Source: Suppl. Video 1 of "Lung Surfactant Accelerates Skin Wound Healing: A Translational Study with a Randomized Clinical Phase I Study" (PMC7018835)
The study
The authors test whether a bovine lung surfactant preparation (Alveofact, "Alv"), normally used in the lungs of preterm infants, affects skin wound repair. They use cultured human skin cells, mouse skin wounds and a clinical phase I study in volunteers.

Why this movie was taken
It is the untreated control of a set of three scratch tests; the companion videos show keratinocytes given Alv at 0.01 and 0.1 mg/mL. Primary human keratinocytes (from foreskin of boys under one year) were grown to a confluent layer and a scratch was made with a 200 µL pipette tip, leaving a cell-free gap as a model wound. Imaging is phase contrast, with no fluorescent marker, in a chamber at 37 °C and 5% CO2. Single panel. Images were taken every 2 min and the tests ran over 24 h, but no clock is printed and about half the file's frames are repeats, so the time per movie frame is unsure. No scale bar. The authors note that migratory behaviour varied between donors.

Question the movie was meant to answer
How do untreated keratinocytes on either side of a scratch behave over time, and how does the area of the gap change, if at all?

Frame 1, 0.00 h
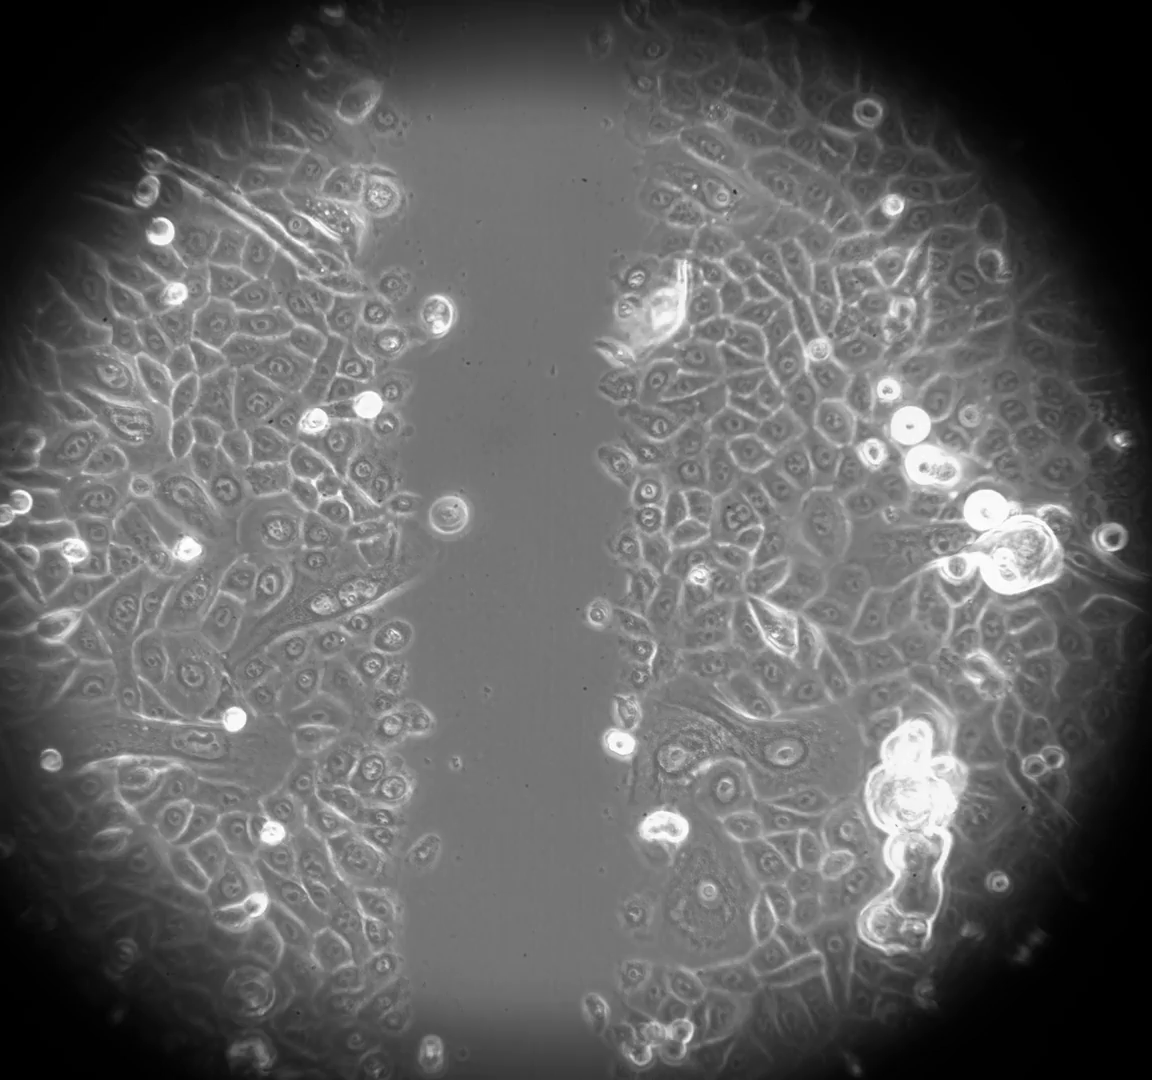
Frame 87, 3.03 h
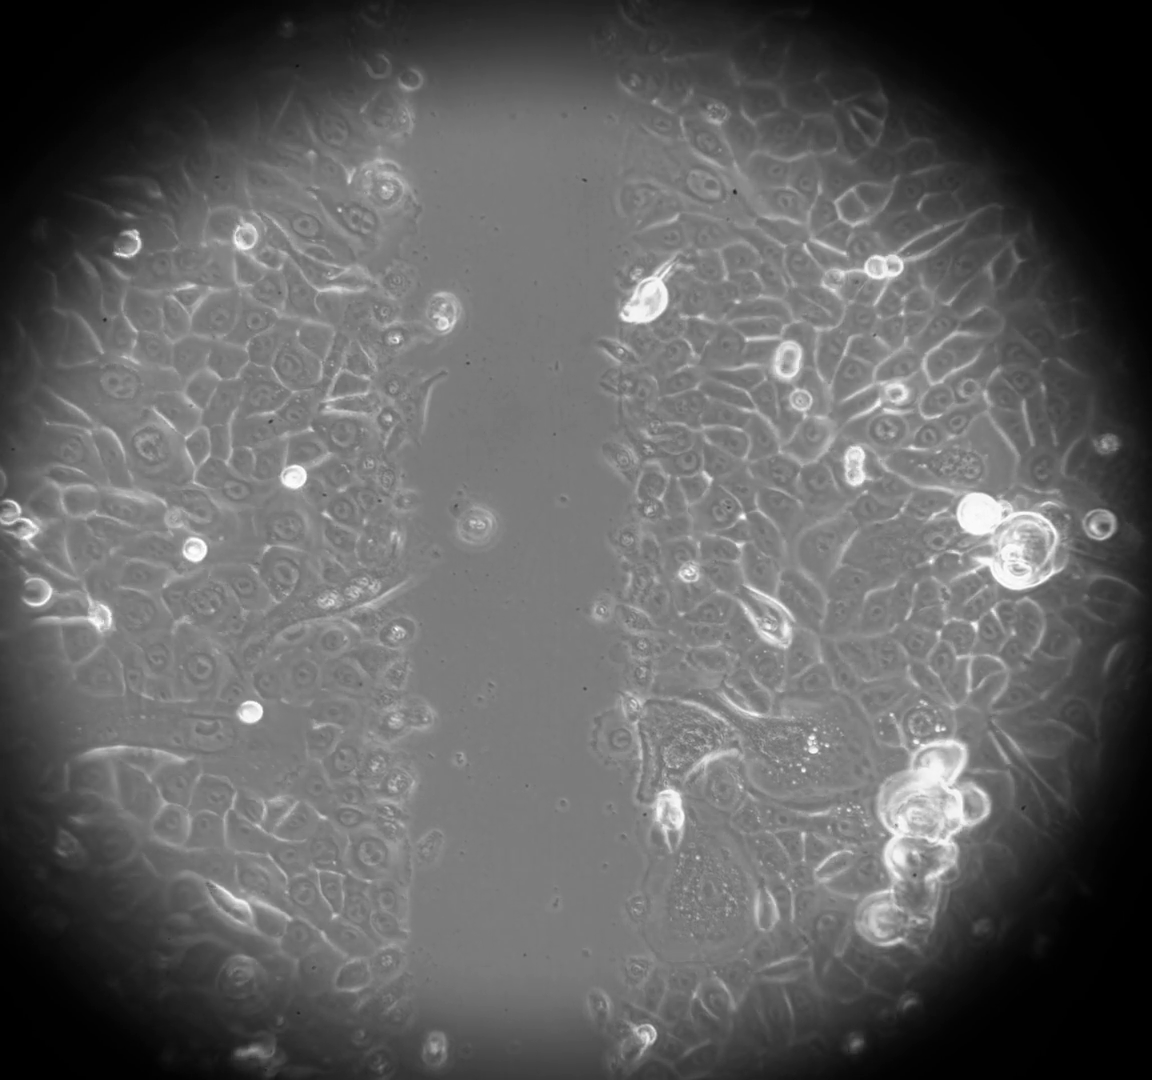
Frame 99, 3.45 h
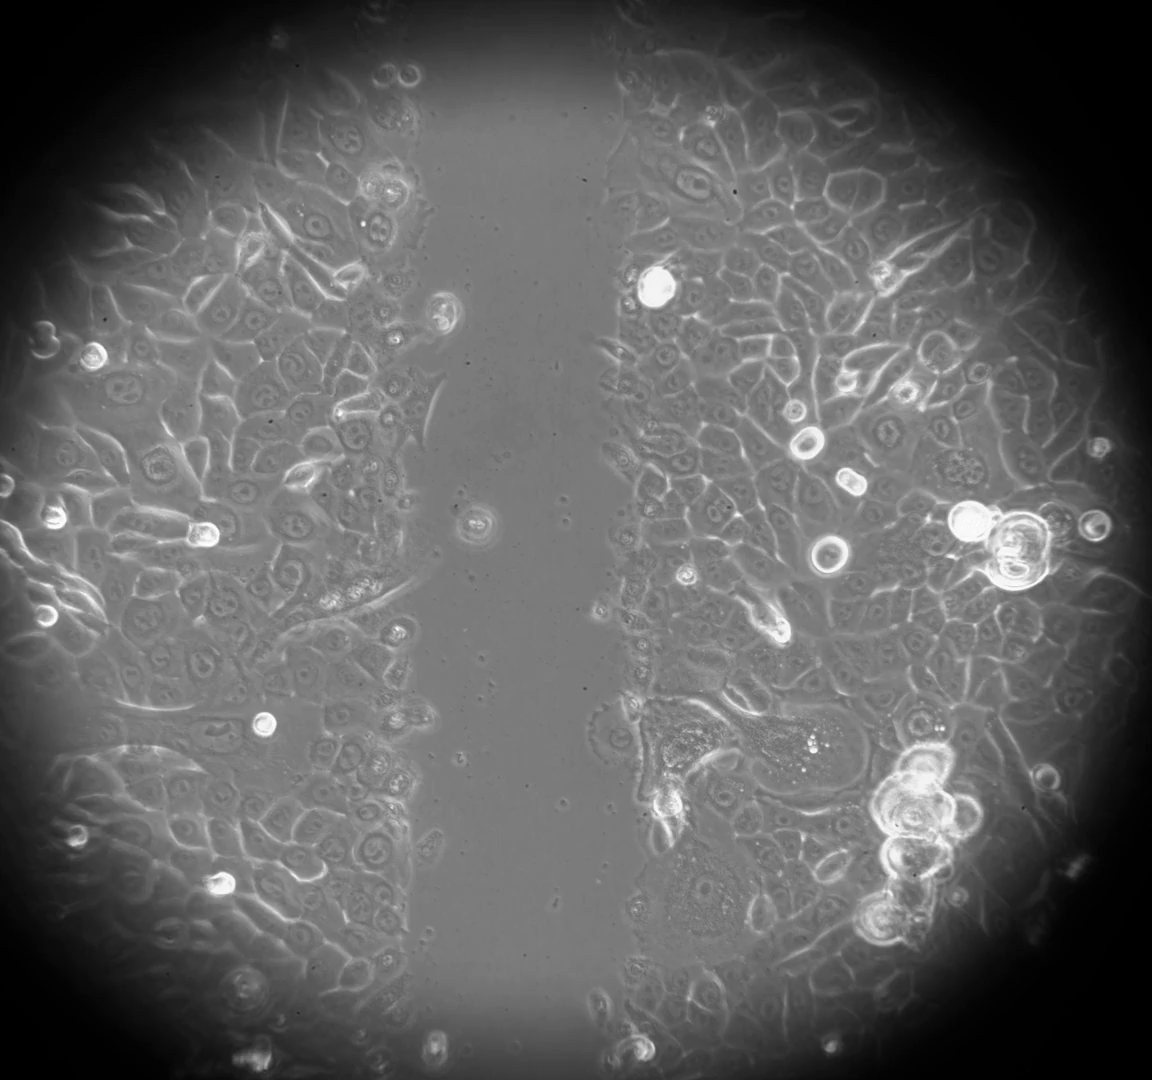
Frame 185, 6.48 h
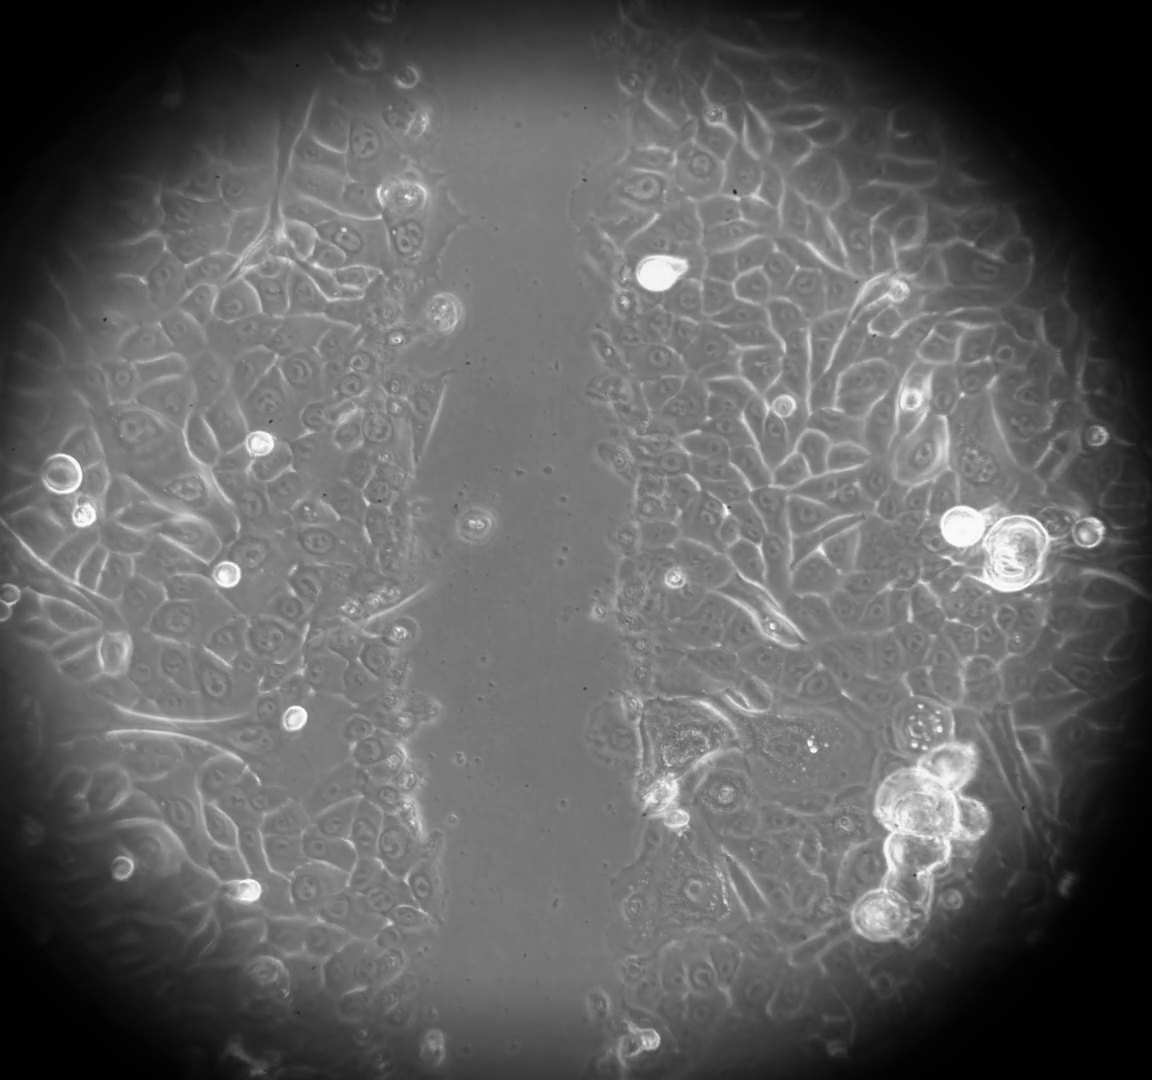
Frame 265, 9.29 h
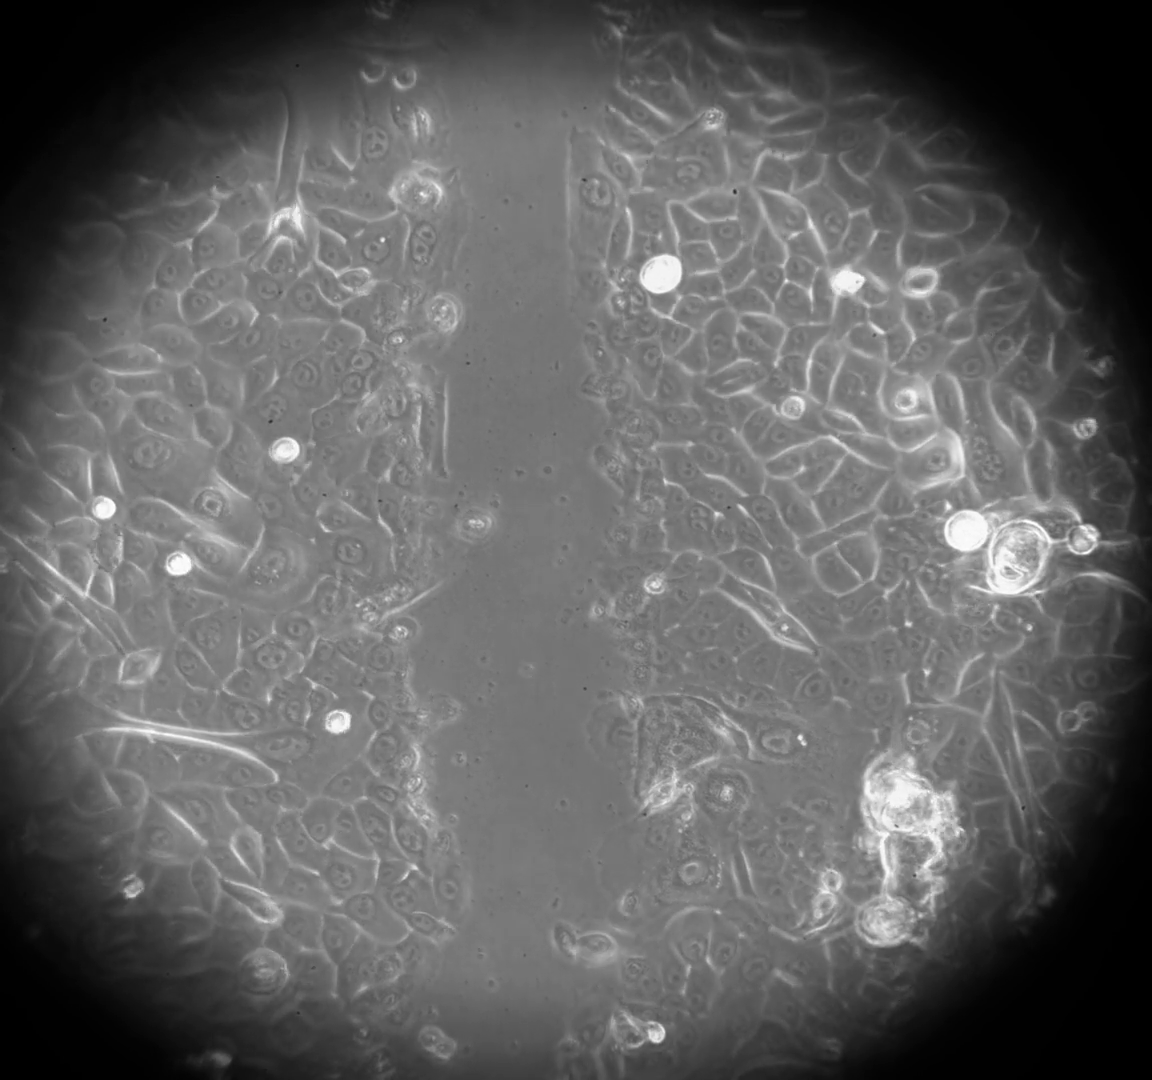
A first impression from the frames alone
A bright rounded cell spreads without dividing into a large flat cell holding a cluster of nucleus-like bodies, which then does not divide. Seen: at 0-0.67 h a bright oval rounded cell sits here. It dims by 1.34 h and by 2.0-2.7 h is a broad flat cell with several round bodies clustered at its centre. A flat cell with such a cluster can be followed at about this place to 24 h, with no rounding or cleavage seen, while neighbours divide. Established: mitotic slippage or failed cytokinesis gives cells with several nuclei or one lobed nucleus, and slippage with polyploidy is reported in differentiating human keratinocytes. Inference: the movie may have caught the exit from a failed mitosis, giving a large, non-dividing cell that stays in the sheet. The notes described the spreading cell and the clustered cell separately; linking them is new. The scratch may be incidental, since the cell was already round in the first frame.

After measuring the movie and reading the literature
Rounded two-nucleus skin cell flattens without dividing
One rounded keratinocyte flattens over about three hours into a large cell that most likely has two nuclei and is not seen to divide afterwards; two nearby rounded cells with one nucleus also flatten undivided, so re-spreading is a more likely account than a failed division.

The deciding tests, a DNA label and frames from before filming began, are not available. What follows concerns one unlabelled cell.

The first reader's link is right. The bright oval cell and the later flat cell with a clustered nucleus are one cell: a granular nuclear cluster shows through the halo in frame 1 and stays in place while the halo fades over 97 frames. A nearby stable sphere keeps its brightness. Sampling every sixth frame to the end shows no rounding or cleavage.

The 'cluster of nucleus-like bodies' resolves, in the clearest later frames, into two apposed nuclei with several nucleoli each. A single lobed nucleus, or a third lobe near frames 405-431, cannot be excluded.

Was this the exit from a failed mitosis? The movie's own comparisons lean against it without excluding it. Two other rounded cells, one touching it and one at the wound margin, flatten early without cleaving and each shows one nucleus (2 of 2). The focal cell has a flat lamella and a visible nuclear cluster from the first frames, which none of six dividing cells shows while round. It is also about two to four times larger in bright area than those six, mostly 680-1,400 px.

Several measurements temper this. Size is not decisive: the margin cell is as small as a mitotic cell, and a cell with two nuclei would be large in mitosis anyway. Speed is a weak guide: the halo fades in 36 frames by one common measure, against 12, 12, 16 and 30 frames in four divisions, and two further divisions had not finished by the end. Of 12 bright round bodies followed from the start, only 3, including this one, flatten undivided.

Two flat cells with apparent paired nuclei and one with a lobed nucleus are already present early in the sheet, and one such cell opens Video 3. The simplest account, about 70%, is that an existing binucleate cell was rounded and re-spread. Why it was round, and how it gained two nuclei, are untested. Failed division just before filming keeps about 17%.

The source paper measures gap closure only; Fig. 1 and Suppl. Fig. 1 show no such cells. Binucleate keratinocytes are known in normal human epidermis (PMC3004957), and blocked cytokinesis produces them in culture (PMC7370216). The event is real but ordinary. Nuclear-labelled imaging begun before the scratch would settle its origin.

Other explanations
1. Failed cytokinesis or slippage just before frame 1, seen at its exit. For: two nuclei, no later division, start unseen, flattening time overlaps poorly but not impossibly with slow divisions (36 against up to 30 frames or more). Against: lamella and nuclear cluster from frame 1; no plate or furrow; two rounded mononucleate cells flatten too. About 17%. An older failed cytokinesis as the origin of the two nuclei is quite possible but not on film.
2. A loosely attached suprabasal or differentiating binucleate cell settling into the layer: a variant of the best explanation, not separable without markers.
3. One lobed nucleus with many nucleoli: about 10-15% for the nuclear form; does not alter the re-spreading account.
4. Fusion or cell-in-cell before frame 1: no sign in the film; about 5%.
5. Overlay of a round cell on a flat one: rejected by continuous frames.

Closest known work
Nearest: PMC3004957 (opened at passages): binucleate cells occur in normal human epidermis, and differentiating keratinocytes are proposed to become polyploid by mitotic slippage and endomitosis. Same: human keratinocytes with two nuclei. Differs: fixed tissue, flow cytometry and DNA probes.
PMC7370216 (opened at passages): blocking cytokinesis in human keratinocytes gives frequent binucleate, large, differentiating cells. Differs: drug or gene perturbation.
PMC13672370 (abstract only): slippage, unlike other routes to genome duplication, gives strongly deformed nuclei.
PMC10935907 (opened, no match for binucleate): live imaging of human keratinocyte cell cycles.
What is left: only one unlabelled film of a presumed binucleate cell re-spreading; I claim no new biology from it.

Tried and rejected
Overlay or slide-off: rejected. Exposure or focus change: rejected by the stable sphere. Many separate nuclei: late frames favour two.
My first speed argument (68 frames against 20-24) used different windows; with one method it shrank to 36 against 12-30 or more. My first 2,100 px reading for rounded cell F was above the mitotic range, but it appears to include neighbour borders and its fate is ambiguous, so F is not counted. Candidate binucleate (800,180) was dropped because a border appears between its nuclei. Cell (868,465) constricts, then leaves its place near a splice; not counted as a division. Cell (790,325) rounds at about 365-377 with ambiguous outcome.
Blob tracking only found candidates; checks failed; two crops in a check were uninformative. No full census of divisions or binucleate cells was made.

